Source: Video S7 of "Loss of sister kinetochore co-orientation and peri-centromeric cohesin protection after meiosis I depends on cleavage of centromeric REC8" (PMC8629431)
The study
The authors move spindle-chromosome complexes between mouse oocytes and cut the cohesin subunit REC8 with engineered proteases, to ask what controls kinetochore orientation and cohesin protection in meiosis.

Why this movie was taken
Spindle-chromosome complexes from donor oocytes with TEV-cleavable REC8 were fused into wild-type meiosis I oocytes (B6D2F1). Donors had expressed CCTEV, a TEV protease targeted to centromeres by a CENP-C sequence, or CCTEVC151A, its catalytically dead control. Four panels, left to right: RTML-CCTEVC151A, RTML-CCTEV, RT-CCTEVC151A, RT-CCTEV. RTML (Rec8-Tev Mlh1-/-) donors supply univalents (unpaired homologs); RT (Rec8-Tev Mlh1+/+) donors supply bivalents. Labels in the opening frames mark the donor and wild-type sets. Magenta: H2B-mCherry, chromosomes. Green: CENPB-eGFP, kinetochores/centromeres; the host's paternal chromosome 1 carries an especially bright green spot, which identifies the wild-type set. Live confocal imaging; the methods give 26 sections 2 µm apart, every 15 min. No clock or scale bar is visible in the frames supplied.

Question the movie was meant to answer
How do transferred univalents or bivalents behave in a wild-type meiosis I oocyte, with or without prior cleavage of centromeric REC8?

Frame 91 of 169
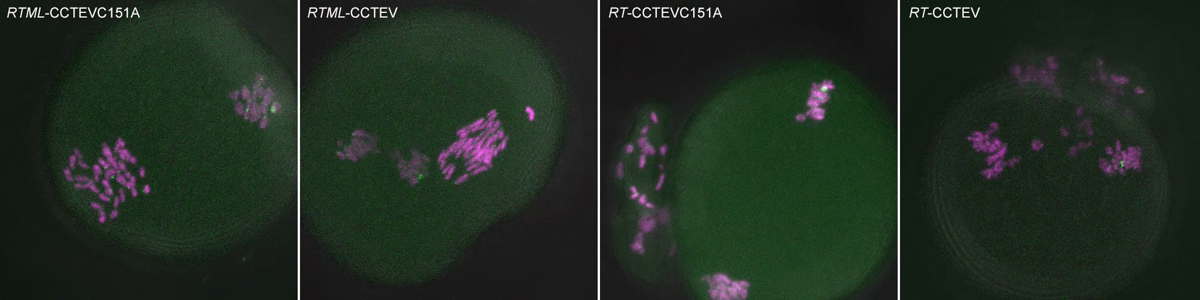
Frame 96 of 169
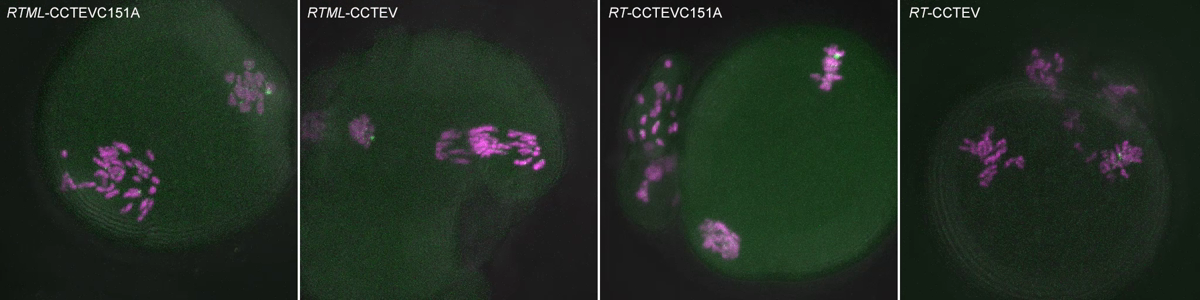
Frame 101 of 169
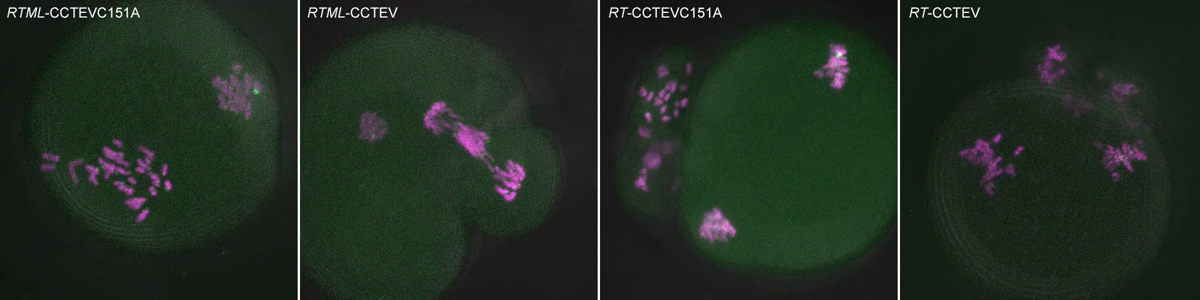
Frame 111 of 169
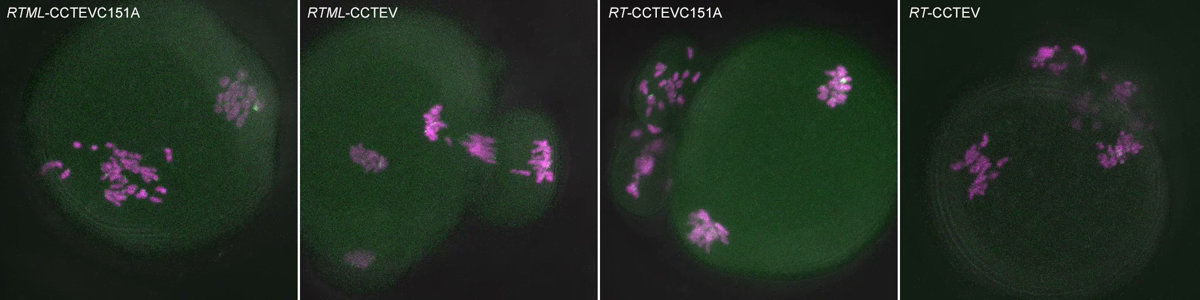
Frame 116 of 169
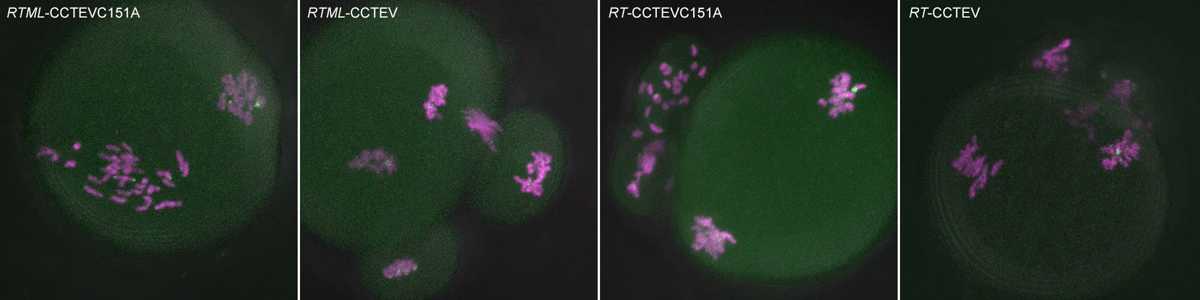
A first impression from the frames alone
A stranded donor mass unlocks late, as both genomes begin to loosen from anaphase. Seen: a fuzzy central mass remains from frame 96 while the donor polar groups compact. Its linking strands are gone by about frame 111. It then frays into rods toward the oocyte (121) and toward the polar body (126-131), with CENPB tips mostly leading. The wild-type halves have already separated cleanly. The release coincides with loosening of the donor and wild-type groups (121-131). Inference: beyond slow cohesin cleavage, merotelic or balanced pulling may be released when anaphase microtubules are dismantled or attachments are reset on entry to meiosis II. A chromatid's final side would then be decided after anaphase proper.

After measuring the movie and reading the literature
Stranded egg chromosomes leave the middle late
In the one mouse egg of this type on film, about a quarter of the transplanted chromosome material stays stuck between the two separated groups for about 75 minutes, then frays into rods that go to both sides at about the time the other chromosome groups loosen for the second division.

What cannot be tested comes first. This is one oocyte, with no label for microtubules, cohesin or CDK1, so the cause of the event is open.

The event itself is real. When univalents lose centromeric cohesin their sister kinetochores turn to opposite poles and the egg can divide. In the RTML-CCTEV egg the donor set enters anaphase at frame 91 and splits in three: two polar groups and a central mass joined to both by strands. The mass holds about a quarter of the donor H2B signal. The wild-type set beside it parts cleanly. Strands to the mass are gone by 113. At 121 rods leave it toward the egg, at 126-131 toward the polar body; a remnant is still in the neck at 138. The other three S7 eggs have no such mass.

The clock needs correcting. Each true image fills five frames, and Figure 7B fixes the step at about 12.7 min. Fraying thus comes about 76 min after anaphase is first seen. The mass opens one step before the donor egg-side group; the wild-type set opens at 118-128. Release and loosening coincide only to about 13 min, and release does not come second, which counts against loosening as its cause.

Are the sisters apart at release? Eleven of 15 rod measurements lie in the range of single chromatids, two between, two in the range of whole univalents. The two rods with a clear centromere dot lead with it. So most look like parted sisters being pulled, but some whole univalents are possible.

Slow loss of residual cohesin is the simplest cause. The paper's own data show REC8 falling stepwise from metaphase I through anaphase, telophase and meiosis II in wild type, and about a quarter of univalents escaping conversion. Balanced or merotelic pull freed by spindle remodelling is not excluded, and could be the last step. Entanglement in the neck is a weaker rival.

A looser relative appears in both S1 eggs, whose donor dyads keep stretched bridges for about 75-90 min; in one of them the host set was measured to loosen at the step when the bridges go. S2, S8 and S9 do not show it.

The paper neither describes nor plots the episode: Figure 7B skips it, and Figures S5 and S6 show other stages or conditions. Lagging from excess cohesin in anaphase I is known, as is late rescue of lagging chromatids. What remains is one striking filmed case. Imaging tubulin and REC8 every 1-2 min in this genotype would decide.

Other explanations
1. First reader's reading: balanced or merotelic fibres hold the chromosomes and let go when the anaphase spindle is dismantled or attachments reset. For: loosening of mass and groups within about one step; 4 of 15 rods have more than chromatid signal, as whole univalents simply let go would; bridges in 2 of 2 S1 oocytes last about as long. Against: the mass opens before, not after, the donor group; the two rods with visible CENPB move centromere-first towards the polar body, as if pulled; no microtubules imaged, and nothing here tests CDK1. Likelihood 0.22.
2. Crowding or DNA entanglement at the polar-body neck. For: strands, and a remnant in the neck at 138. Against: the mass exists at frame 96 before a tight neck; the wild-type set is clean. Likelihood 0.15.
3. Artefact of projection, duplication or display. Against: six successive true images (91-116) and a consistent fate. Likelihood below 0.05.

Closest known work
Nearest, passages opened: PMC13192740 (2026 preprint). Same: excess cohesin makes chromosomes lag in anaphase I in mouse oocytes; less REC8 or more separase relieves it. Differs: homologs in bivalents, and no late release at meiosis II entry in the passages read.
PMC6680117 (passages opened): lagging chromatids in meiosis II mostly still segregate correctly; late correction of attachments. Differs: anaphase II, 15 single laggards.
PMC4507009 (passages opened): sister chromatids of univalents part in meiosis I, live. Differs: no long-stranded mass in the passages read.
PMC8013787 (passages opened): centromeric cohesin deprotection needs APC/C, not tension; meiosis II.
PMC8629431 (source, opened): same oocyte, end counts only.
PMC3898714 (abstract only): univalents and the checkpoint.
Left as new: one filmed case of a large midzone mass resolving to both sides about 76 min after anaphase.

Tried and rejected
My first draft said most released rods are plainly chromatids from a comparison with late rods in general; the direct measure weakens this to 11 of 15 measurements. The first measure of three rods pointed the other way in two. A 15 min clock for this panel: rejected by Figure 7B stamps. Saturation or duplicate frames as the source: rejected. S1 host solidity at frames 63-73: unusable, other sets in the box. CENPB counts per rod: too dim. Tracking each chromatid: not possible at 12.7 min.

